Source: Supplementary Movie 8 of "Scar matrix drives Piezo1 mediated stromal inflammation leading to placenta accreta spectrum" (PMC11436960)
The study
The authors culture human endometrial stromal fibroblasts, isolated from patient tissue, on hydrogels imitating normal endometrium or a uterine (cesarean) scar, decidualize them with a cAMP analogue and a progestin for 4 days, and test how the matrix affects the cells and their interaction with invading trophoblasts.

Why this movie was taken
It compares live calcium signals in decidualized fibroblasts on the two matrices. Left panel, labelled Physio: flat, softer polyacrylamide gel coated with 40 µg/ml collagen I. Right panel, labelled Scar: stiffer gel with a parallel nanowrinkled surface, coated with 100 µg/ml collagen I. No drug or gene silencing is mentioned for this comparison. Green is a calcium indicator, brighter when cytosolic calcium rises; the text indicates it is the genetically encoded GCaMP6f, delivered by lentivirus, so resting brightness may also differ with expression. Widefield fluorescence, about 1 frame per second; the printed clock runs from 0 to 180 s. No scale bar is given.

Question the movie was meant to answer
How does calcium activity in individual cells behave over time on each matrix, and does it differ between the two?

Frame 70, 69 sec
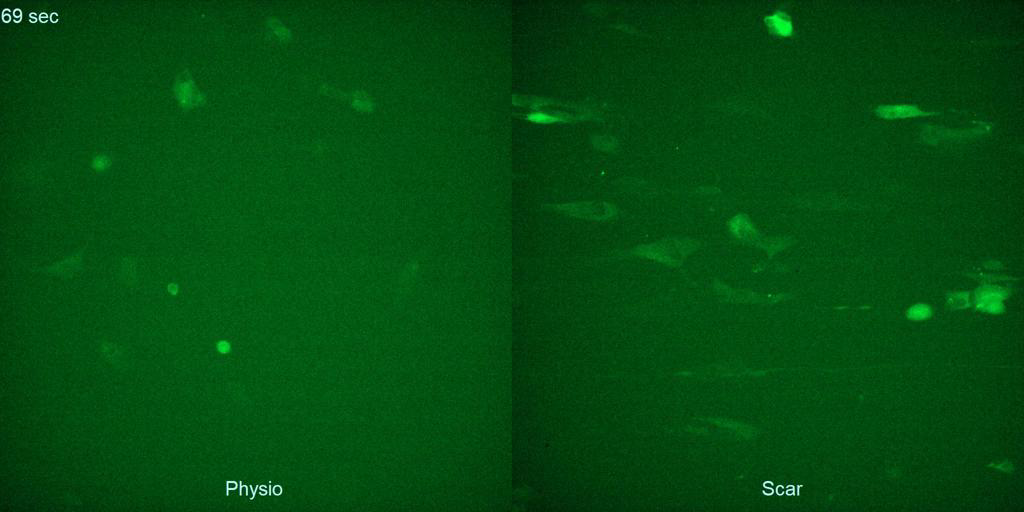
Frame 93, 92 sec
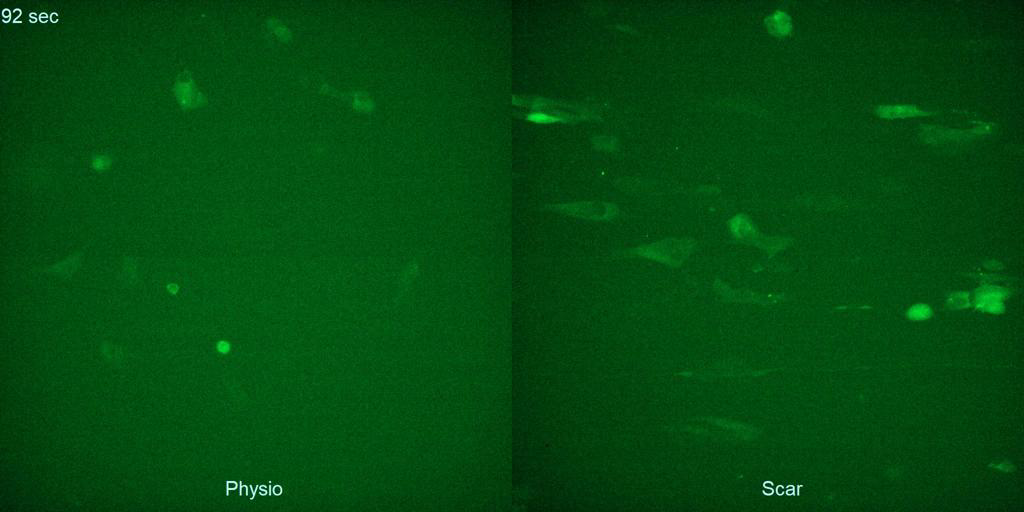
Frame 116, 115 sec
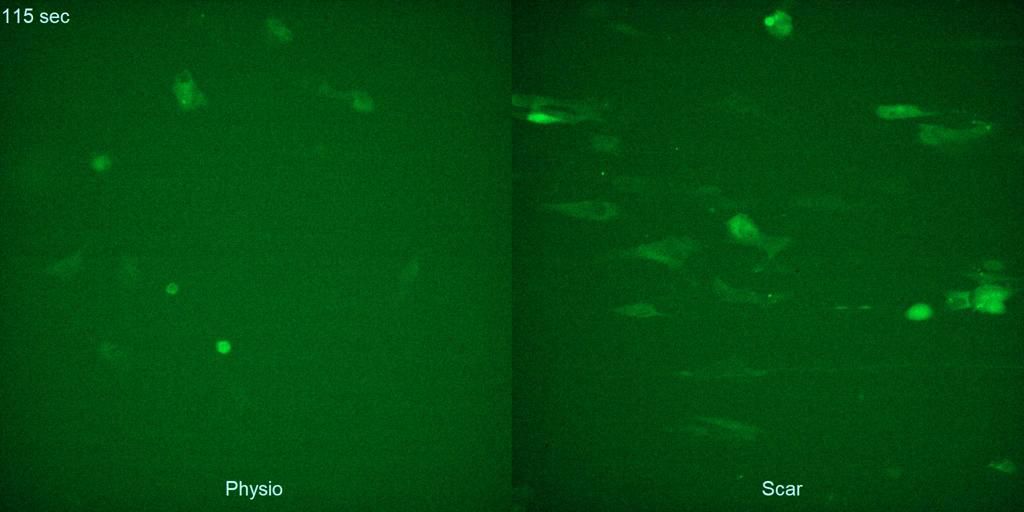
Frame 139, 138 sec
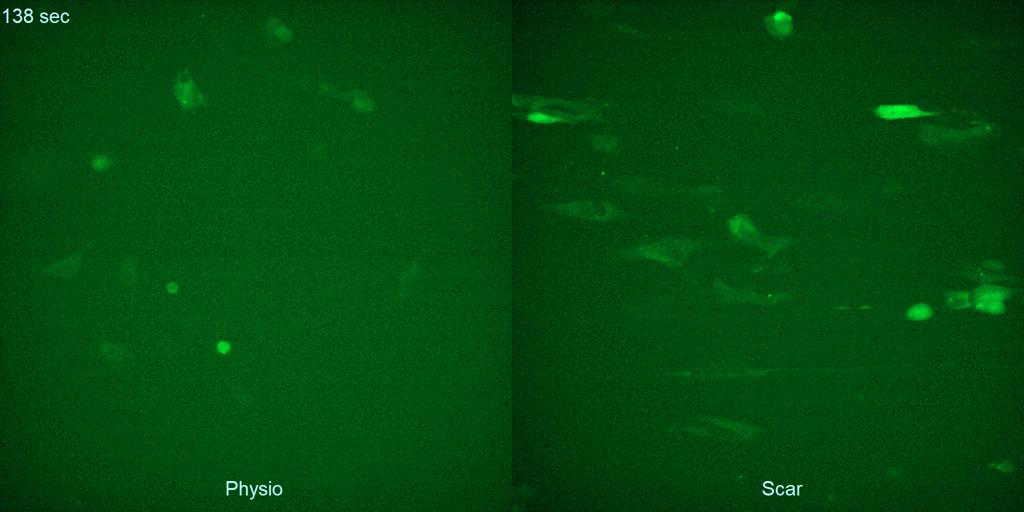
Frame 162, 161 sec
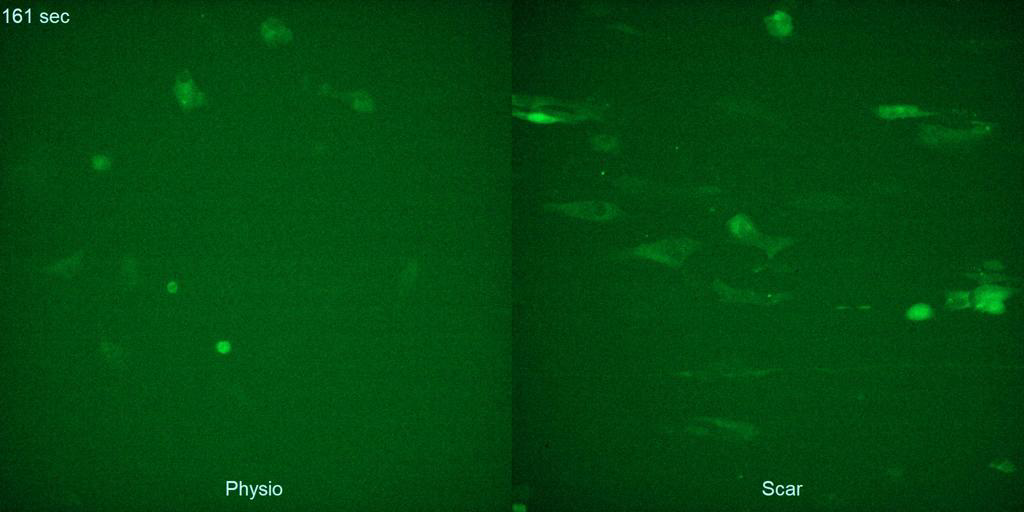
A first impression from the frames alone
Tip-to-body calcium wave starts at a tip with a constant bright spot, where a beaded thread from the neighbour's process seems to arrive. Seen: the tip peaks at 101 s, the middle at 104 s and the broad end at 108 s, while the tip dims. In resting close-ups the same tip holds a small bright spot, and a dotted line of puncta runs between the neighbouring tapered cell's process and this tip. Inference: the launch site may be a specialised adhesion, a thickened end or a contact with a thin neighbour process, so the trigger could be local tension or a thread-like cell contact. The neighbour did not fire just before the wave, so direct relay of a calcium spike is not supported. The overlap may be only geometric.

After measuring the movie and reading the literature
Calcium wave sweeps from one cell tip
In one uterine-lining fibroblast on the scar-like gel, calcium rose at a narrow tip and swept to the broad end in about seven seconds; the bright dot at that tip did not respond to calcium, and the beaded thread beside it flashed on its own schedule, so neither is shown to be the trigger.

What could not be tested comes first: nothing here shows why the wave starts where it does. There is one full wave in this cell, one frame per second, and no view of membrane, adhesions or Piezo1.

The wave itself is real. Calcium reaches half-height at the narrow tip at about 98 s and at the broad end at 105 s, while the tip dims. Drift and clipping do not explain it. When the movie opens, the broad end is still fading and the tip is at rest, just like the later wave's tail, so an earlier wave probably ran the same way. That is inferred from a truncated event.

The bright dot sits in the earliest region, but the tip lights up nearly at once, so the origin cannot be pinned to it. The dot adds an almost constant 38-47 grey levels while the cytosol around it doubles. Two other puncta do scale with calcium; one feature in the upper cell did not, near its bright peak. The dot therefore looks like a granule, debris or inert indicator, though a hidden adhesion remains untested.

The thread is not an extension of the upper neighbour in calcium terms: it stays dark in both of that cell's spikes. It also stays dark in the wave, apart from a dot belonging to the waving cell. Instead, a slim band along it flashes twice by itself, at 4-6 and 83-85 s, moving toward the tip. It is probably a third, dim process. One of its two flashes came about 6 s before the tip began to rise; the other was followed by no wave. Random timing gives such a lead in 16-24% of placements, so seeding is neither supported nor excluded.

End-first onset is not unique to this cell, nor is it the rule. It occurs in 6 of 14 mapped Scar events, in 5 of 9 regions; 6 are near-simultaneous and 2 neither. Only two events take more than five seconds. A neighbour with a dot begins at its opposite end in 2 of 3 events. In Movie 11, one DMSO region repeats its order in 2 of 2 events; Movie 10's large cell starts in its middle.

The paper reports per-cell frequency and amplitude only. The nearest paper I opened describes local Piezo1 flickers near adhesions; a multi-second wave from a tip in these cells is the small addition. Most likely this is an ordinary intracellular wave with an incidental dot and thread.

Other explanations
1. Trigger by the thin third process (about 15%). For: it fired at 83-85 s, ran toward the tip, and the tip ramp began about 6 s later. Against: only 1 of 2 thread events was followed by a wave; with two events 79 s apart, chance alone gives such a lead in 16-24% of placements. A refractory tip after the earlier wave could explain the miss, so it is not excluded.
2. Relay of the upper neighbour's spike through the thread (<5%): 0 of 2 upper spikes light the thread; they come about 36 s before and 33 s after the wave.
3. Dot as a calcium-responsive thickened end (<5%): its excess does not scale. Granule, debris, autofluorescence or inert indicator fit. An adhesion unseen in this channel is untested.
4. Local traction or Piezo1 at the tip (20-30% as upstream cause, compatible with the main reading): untested here.
5. Drift, focus, saturation or display artefact (<2%): checks.

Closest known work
Nearest, opened by keyword passages: PMC6685976, myosin-driven Piezo1 calcium flickers enriched near force-producing adhesions and often at the cell periphery. Same: peripheral calcium onset, possible force link. Differs: brief local flickers, not a seven-second wave through the cell; this movie does not test force or Piezo1.
PMC11213468 (opened, keyword passages): TRPV4 calcium activity at the downstream end of flow-aligned endothelial cells. Same: one end of an elongated cell is the hot spot. Differs: endothelium, flow, local signals.
PMC4300085 (not opened): model of abortive and propagating IP3-receptor waves. PMC4203723 (not opened): stretch-initiated calcium oscillations in human mesenchymal stem cells.
Left as new: end-first waves recorded in some decidualized endometrial stromal cells on scar-like gel, plus an independently firing thin process. Searches found no paper on this in these cells. Fixed wave origins at endothelial edges are a recalled lead that I could not find.

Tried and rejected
Dot as part of the calcium signal: rejected for this cell, with the caution that one upper-cell feature also stayed constant near its bright peak; the tip dot was tested at unsaturated levels and two other puncta scaled. Thread in calcium continuity with the upper cell: 0 of 2 events, rejected. Thread-to-wave coupling: 1 of 2 events, within chance. 'Scar cells generally start at an end': not supported, 6 of 14 events. 'Dots mark origins': not supported; dots lie off cells and in a silent cell, and region 11 gives at best 1 of 3. Upper cell starting at its process end: a check suggested it, but timing maps put onset in the body near the process root with the process later. Physio comparison: one clear event, too few. Speed in micrometres: no scale.

